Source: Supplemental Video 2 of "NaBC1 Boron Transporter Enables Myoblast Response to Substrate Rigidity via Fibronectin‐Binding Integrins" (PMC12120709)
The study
The authors grow C2C12 mouse myoblasts on polyacrylamide hydrogels of three stiffnesses (soft 0.5 kPa, medium 9 kPa, rigid 35 kPa) and add soluble boron (borax, 0, 0.59 or 1.47 mM) to stimulate the boron transporter NaBC1. They test whether this transporter takes part in how cells sense stiffness.

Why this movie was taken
It belongs to a set of nine live films used to measure actin movement at the cell edge with kymographs. Cells carry LifeAct-GFP, which labels filamentous actin (shown in grey; brighter means more label), and had been on the gel for about 24 h. Single panel, confocal, 40x oil objective, one frame every 2 s for about 4 min; printed clock 00m00s to 03m58s. Scale bar 20 µm. The file's caption does not give the stiffness, coating or boron dose; the films are cited with the fibronectin-coated gels, and this one is probably a soft gel, but that and the dose are unsure.

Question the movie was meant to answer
How does actin move in a cell under this combination of gel stiffness and boron, and how fast?

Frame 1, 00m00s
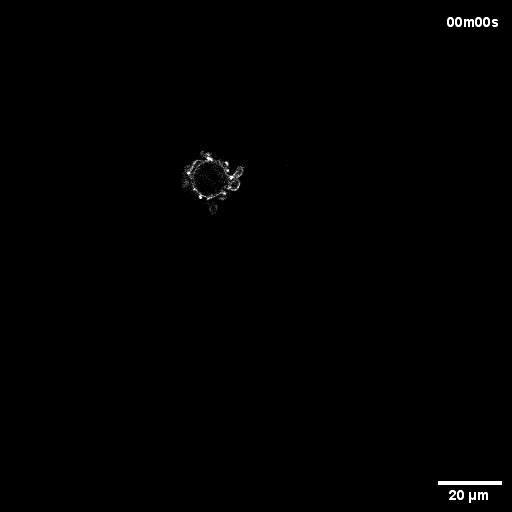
This myoblast is rounded and barely spread after about 24 h on its gel, and its filamentous actin is confined to a thin cortex beneath the membrane. LifeAct-GFP traces that cortex as a ring roughly 13 µm across, with a dark interior and no stress fibres or flat lamellipodium in this confocal plane.

In well-spread myoblasts, integrins bound to fibronectin link to actin through a molecular clutch: actin polymerises at the edge, myosin pulls it rearward, and a gel that resists lets adhesions and stress fibres grow. A very soft gel resists little, so cells often stay round. That would fit a soft gel here, though the stiffness is not given, and poor attachment or failing health could give the same shape. The experiment asks whether boron acting through NaBC1 changes this coupling, read out as actin speed at the edge.

The edge itself carries several rounded or finger-like protrusions a few micrometres wide. Two on one side have actin-lined rims around dark lumens, as expected of blebs: membrane pushed out by cytoplasmic pressure where the cortex weakens or detaches, then re-lined with actin. Bright foci at their bases and along the ring are probably denser cortex or small folded, retracted blebs. Whether they are growing or retracting, one frame cannot tell.

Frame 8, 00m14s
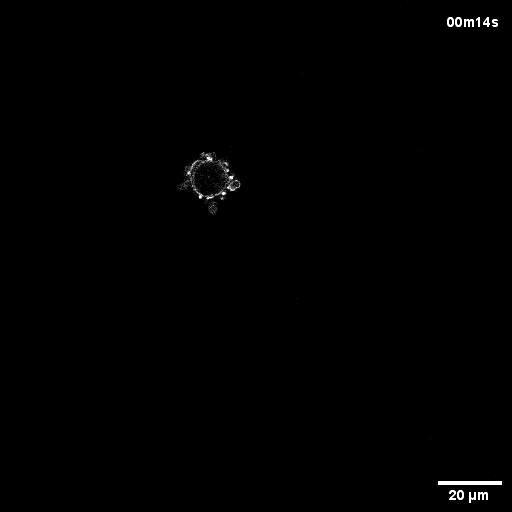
The myoblast is remodelling its surface protrusions while its cortex holds still: the actin ring keeps its size and position, and most bright foci stay put for 14 s, so they are stable dense actin rather than travelling flow.

One of the two neighbouring protrusions, the finger-like one, persists to 8 s and is gone from the plane at 10 s. Losing several micrometres within 2 s is too fast for ordinary bleb retraction, where myosin pulls back a rebuilt cortex over tens of seconds. It more probably swung out of the confocal plane, or pinched off. Its rounded neighbour keeps its actin rim throughout, consistent with a bleb already re-lined with cortex.

Across the cell, a weakly labelled protrusion reaches about 2–3 µm farther out, chiefly after 4 s. Pressure-driven bulging of sparsely lined membrane could do this, as could an existing projection tilting into focus. No spreading or organised rearward actin flow is visible, so the cell still shows little sign of clutch-based traction.

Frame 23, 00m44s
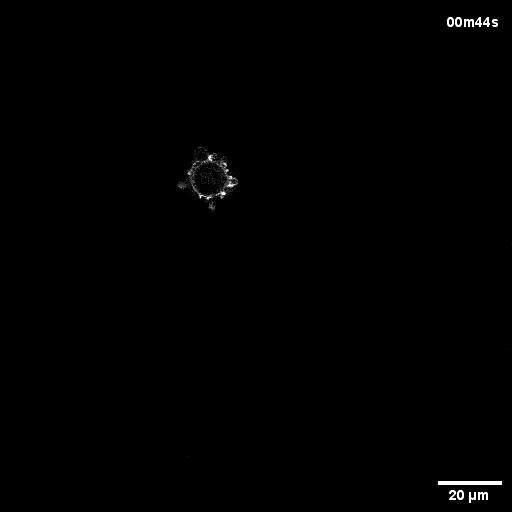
The myoblast is running an asynchronous bleb cycle, with one protrusion forming while others shrink. A new, weakly labelled bulge appears beside the bright focus on the side away from the gap between the two faint protrusions. It is first visible around 28 s, reaches about 4 µm beyond the ring by 34 s, and has a faint outer rim by 44 s. This order fits pressure pushing out actin-poor membrane that then begins to rebuild its cortex, although drift into the confocal plane could contribute.

The older rimmed bleb goes the other way: its round lumen narrows, its rim thickens and its tip recedes by less than 1 µm over 30 s. That slow inward movement is what myosin contracting a rebuilt cortex would produce, though myosin is not labelled. Of the two faint protrusions, one narrows and shortens, while the other condenses without reaching farther, probably as actin assembles inside them.

The main ring keeps its size, so the blebbing brings no spreading. Sustained blebbing shows an active, contractile cortex, but does not settle whether the soft gel or poor health causes it.

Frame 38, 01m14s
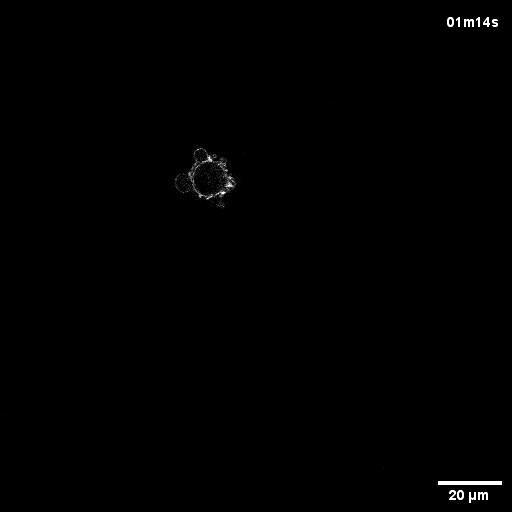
The myoblast now shows a nearly full bleb cycle at one site, inflation followed by cortex rebuilding. The condensed faint protrusion persists to 48 s and has dwindled by about 56 s. Near the same spot, a rimless haze then swells between about 60 and 68 s, probably cytosol carrying unbound LifeAct-GFP. By 74 s it has an actin rim and reaches about 5 µm beyond the ring. The main cortex stays continuous across its base, so the membrane more likely peeled off the cortex than burst through a large gap in it.

The bulge that formed around 28–34 s holds its reach until about 60 s while its rim closes into an almost unbroken line, which favours real cortex assembly over drift into focus. Its tip then begins to recede, by about 0.5 µm at 74 s, as the rim roughly doubles in brightness: the first sign that the new cortex is being pulled in after a plateau of about half a minute. The older rimmed bleb loses most of its lumen by about 64 s and collapses into dense actin, as expected of contractile retraction, supporting the idea that some bright foci are retracted blebs.

The ring neither spreads nor shows coherent rearward flow: edge actin is mostly cycling through blebs.

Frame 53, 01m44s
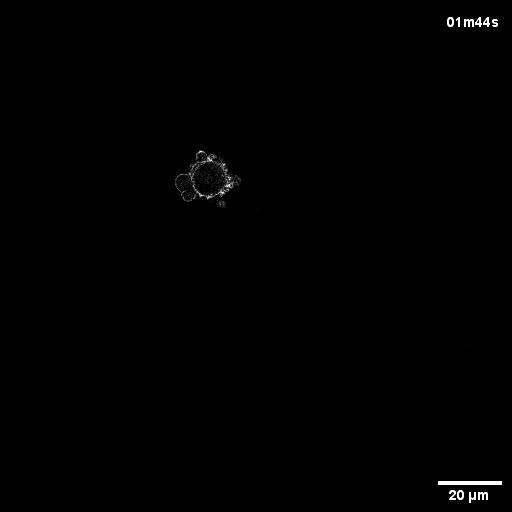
The myoblast adds a second bleb against the flank of its newest large one, so its cortex is being breached repeatedly in the same region. A faint haze beside that bleb's base at about 80–84 s gains a thin actin rim by 88 s, and by 104 s is a well-lined dome 4–5 µm across. Probably the membrane there was already loosened from the cortex or poorly supported, and pressure extended the detachment sideways; the main ring stays continuous beneath both. The large bleb holds its reach while its rim becomes brighter and more complete, indicating that cortex is still assembling.

The bleb that formed around 28–34 s is now clearly retracting: its tip recedes by about another 1 µm, roughly 2 µm/min, it narrows, and actin at its crown more than doubles in brightness. This is consistent with myosin acting once the new cortex is dense enough.

The opposite flank is cycling too. Where the older rimmed bleb collapsed, a faint bulge grows from about 80 s and by 104 s is a small, faintly rimmed bleb reaching 3–4 µm out, so one site can bleb again within about half a minute.

The cell body still neither spreads nor shows rearward actin flow.

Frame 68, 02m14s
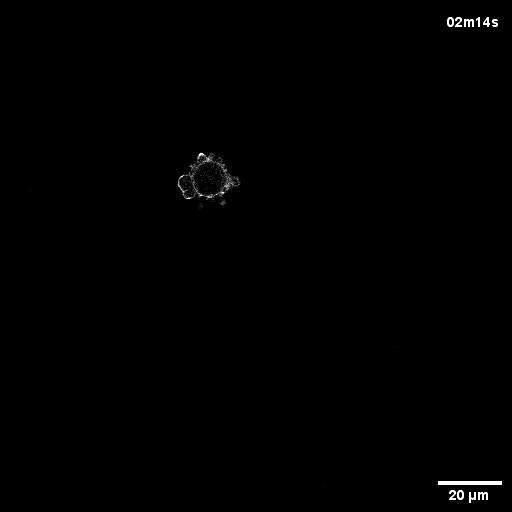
The myoblast's paired blebs have both moved from cortex assembly into retraction. The large bleb holds its reach until about 120 s, then its tip recedes by roughly 1 µm by 134 s, while its rim thickens and flattens from a smooth arc into a straighter contour. Its side bleb starts pulling back at about the same time, despite forming later. Their rims now make one notched outline with only a partial partition, so they probably share cytoplasm and a contractile shell. Myosin tightening the new actin would explain the brighter, less rounded rim better than simple deflation.

The bleb from 28–34 s is further along: its tip recedes by nearly another 1 µm, its lumen narrows, and actin piles up at its crown, as happened before the older bleb collapsed.

A faint, rimless haze appears from about 128 s a few micrometres beyond the ring near the side bleb. It may be a new bleb or one entering focus. The main ring keeps its size, so this inward actin movement is bleb retraction, not adhesion-coupled rearward flow.

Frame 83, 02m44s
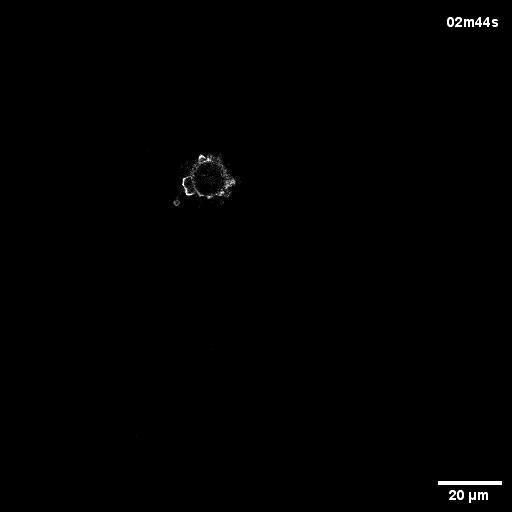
The myoblast is now mainly pulling its blebs back, with contraction outpacing new inflation. The paired blebs retract together: the large one's tip recedes steadily by about another 1.5 µm, or roughly 3 µm/min, and the side bleb shortens alongside it. Their shared rim becomes brighter and angular, and the internal partition is lost. This fits myosin buckling and compacting a common actin shell, whereas simple pressure loss would not explain the denser actin.

The bleb from 28–34 s flattens further onto its base. On the opposite flank from the pair, a small bleb still rimmed at 148 s has shrunk into dense actin by 164 s, again linking bright foci to retracted blebs.

A separate actin-rimmed ring, about 2 µm across, appears near 160 s and sharpens by 164 s, some 4–5 µm beyond the pair. It is probably a shed vesicle or the tip of a stalked bleb drifting into the plane; no connection or pinching-off is visible. The faint haze noted earlier fades without gaining a clear rim, so it probably was not a growing bleb here.

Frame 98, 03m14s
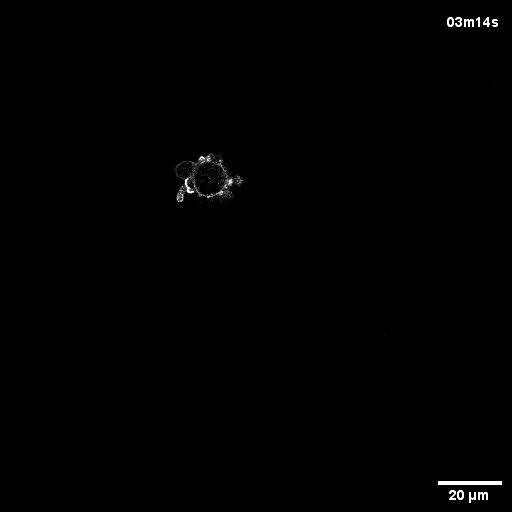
The myoblast has begun a new round of inflation while its older blebs finish contracting. A faint haze beside the retracting pair, on the flank toward the 28–34 s bleb, appears at about 168 s, reaches full height by about 178–182 s, and by 194 s has a thin, smooth actin rim around a dome roughly 6 µm across. This repeats the earlier order, pressure-driven membrane detachment and then cortex rebuilding. Cytoplasm squeezed from the contracting pair may have contributed. The pair's tip recedes only about 1 µm more, probably because its compacted actin resists further shortening.

The 28–34 s bleb is now a nearly lumen-free knot of actin. Small, faintly lined bulges grow from the bright focus next to it and on the opposite flank, where a bleb had collapsed by 164 s, so dense actin sites can bleb again.

The detached-looking ring proves to be the tip of a stalk. A faint tail toward the pair is visible by about 170 s, brightens, and reaches the pair's rim by about 186 s, while the tip is already drawn in by about 1.3 µm. That favours an attached protrusion shortening as it tilts into the plane over a shed vesicle. The cell body still does not spread.

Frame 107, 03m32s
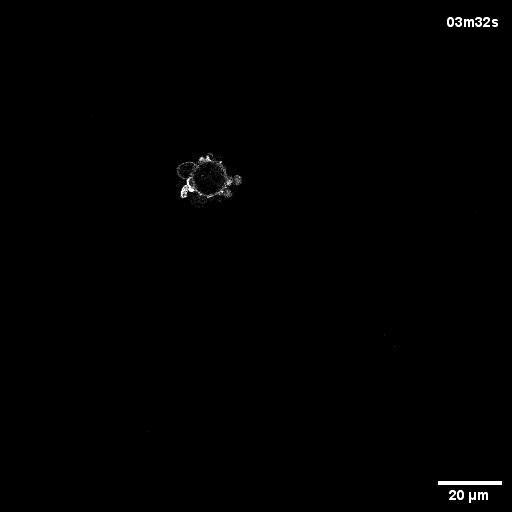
The myoblast is pulling in its stalked protrusion while the newest large bleb finishes building its cortex and starts to contract. The protrusion's tip moves about 1.5 µm toward the cell in 18 s, roughly 5 µm/min and faster than before. Its lumen fills with dense actin, and the link to the pair's compacted rim widens into a broad, bright base. A contracting, attached bleb therefore fits, although tilting into the plane could add to the brightening and apparent shortening.

The pair itself recedes only about another 0.5 µm. The large new bleb's rim becomes brighter and more continuous while its tip already recedes by about 0.6 µm from about 198 s. Its plateau was thus only about 20 s, and assembly and contraction of the new cortex overlap.

A faint, rimless haze appears next to the stalk's base, in the sector where a faint haze lay at about 125–160 s. It is visible from about 202 s and reaches roughly 4 µm out by 212 s. It may be another bleb starting, but without an actin rim, drift into focus remains possible. On the side opposite the pair, a small bulge becomes rounder and better lined. The main ring still neither spreads nor shows rearward flow.

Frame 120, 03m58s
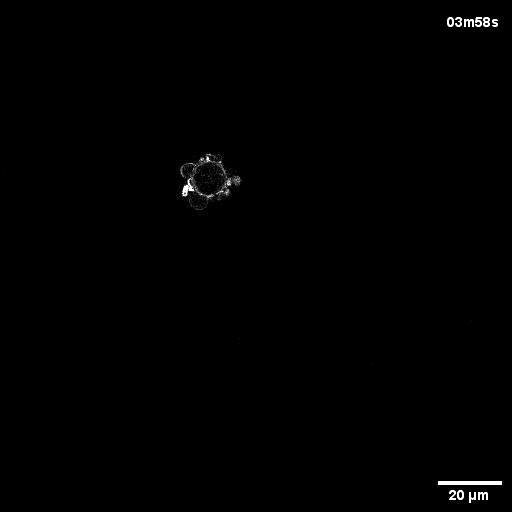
The myoblast ends the movie still cycling blebs: one has just been lined with actin, one is retracting and one is nearly compacted. The haze near the stalk's base proves to be a real bleb. It gains a patchy actin rim from about 216–220 s and by 238 s is a thinly lined dome about 6 µm wide, reaching just over 4 µm out, with the main cortex continuous across its base.

The large bleb formed around 168–182 s keeps retracting. Its tip recedes steadily by about another 1 µm, roughly 2 µm/min, as its outer rim brightens, consistent with myosin tightening the rebuilt cortex. The stalked protrusion slows, shortening by less than 1 µm while its lumen almost disappears, probably because its packed actin resists compression. The knot left by the 28–34 s bleb loses more than half its peak brightness, perhaps through actin disassembly, although drift out of focus could contribute.

The ring never spreads; over the whole movie it narrows by roughly 0.5 µm, which slight focus drift could also produce. Kymographs here would report mainly bleb expansion and retraction, not clutch-coupled rearward flow. Stiffness, boron and cell health remain unseparated as causes.

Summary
This C2C12 myoblast stays rounded, with filamentous actin in a thin cortical ring about 12–13 µm across, and spends four minutes blebbing instead of spreading. Cytoplasmic pressure probably pushes membrane off the cortex; actin then lines the bare membrane, and myosin (unlabelled) probably contracts the new shell. Blebs run out of phase. One inflates at 28–34 s, retracts from about 65 s and is a dense actin knot by 194 s, which then fades. A second swells at 60–68 s, has a rim by 74 s and gains a side bleb by 88 s; the pair retracts from about 115–120 s into bright, angular actin. A third fills at 168–182 s, has a rim by 194 s and shrinks from about 198 s. A fourth, first seen near 202 s, is thinly lined by 238 s. An attached, stalked protrusion comes into view at 160 s and shortens from about 166 s. The opposite flank forms smaller blebs at nearly one site three times (present at the start, about 80–160 s, and from about 175 s). The ring never widens, narrowing by roughly 0.5 µm, with no lamellipodium or stress fibres in this plane.

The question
Partly. The movie shows how edge actin moves in this cell: it assembles on expanding blebs and is then drawn inward. Large blebs gain their 4–5 µm of height in about 6–20 s, or roughly 10–40 µm/min; the upper figure (28–34 s) is uncertain because the faint haze is barely above what the compressed file preserves. Retraction is slower: about 2 µm/min for the first and third blebs (74–134 s, 194–236 s), 3 µm/min for the pair (134–164 s) and 3–5 µm/min for the stalk (166–212 s). These are rough tip speeds in one plane. The pace fits blebs elsewhere, which expand for 10–30 s and retract over 1–2 min [PMC4632591]. No coherent rearward flow is visible, so a kymograph would not give a clutch-coupled flow speed here. Two companion films (1 and 3) also show rounded cells, with shorter protrusions, whereas films 4 and 6 show spread cells with stress fibres. Rounding is therefore not unique to this cell, but their conditions are not labelled either. One cell of unconfirmed stiffness and dose cannot show an effect of boron, NaBC1 or gel.

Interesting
1. The large blebs arise on neighbouring sectors of one side (rims at 44, 74, 88, 194 and 238 s), while the opposite flank blebs repeatedly but smaller. Membrane–cortex attachment may be weaker over a broad patch, or shrinking blebs may pass cytoplasm to neighbours. The size difference is clear in this plane, the cause a guess. Volumetric imaging with an ezrin marker, plus active ezrin to strengthen attachment, would test it.

2. The ring under large blebs stays continuous, and under the second and fourth its LifeAct-GFP signal falls little, if at all, while they are inflated. In migrating Dictyostelium, the old cortex under a bleb is completely degraded [PMC12699424]. Here it may persist and separate bleb from body. Moderately sure; small gaps, or cortex above and below the plane, could be missed. A membrane dye with faster 3D imaging, and bleaching of base actin, would test this.

3. Retracted blebs leave dense actin, and new blebs arise at or beside such foci (80–104 s and 175–194 s on the opposite flank). Compaction may outpace disassembly and weaken the adjacent cortex; the first bleb's knot dims only late, mostly after about 190 s. The dense actin is clear, though folding or focus could add brightness; the causal link is weak. Myosin or ROCK inhibition, cofilin depletion and photobleaching would separate contraction from turnover.

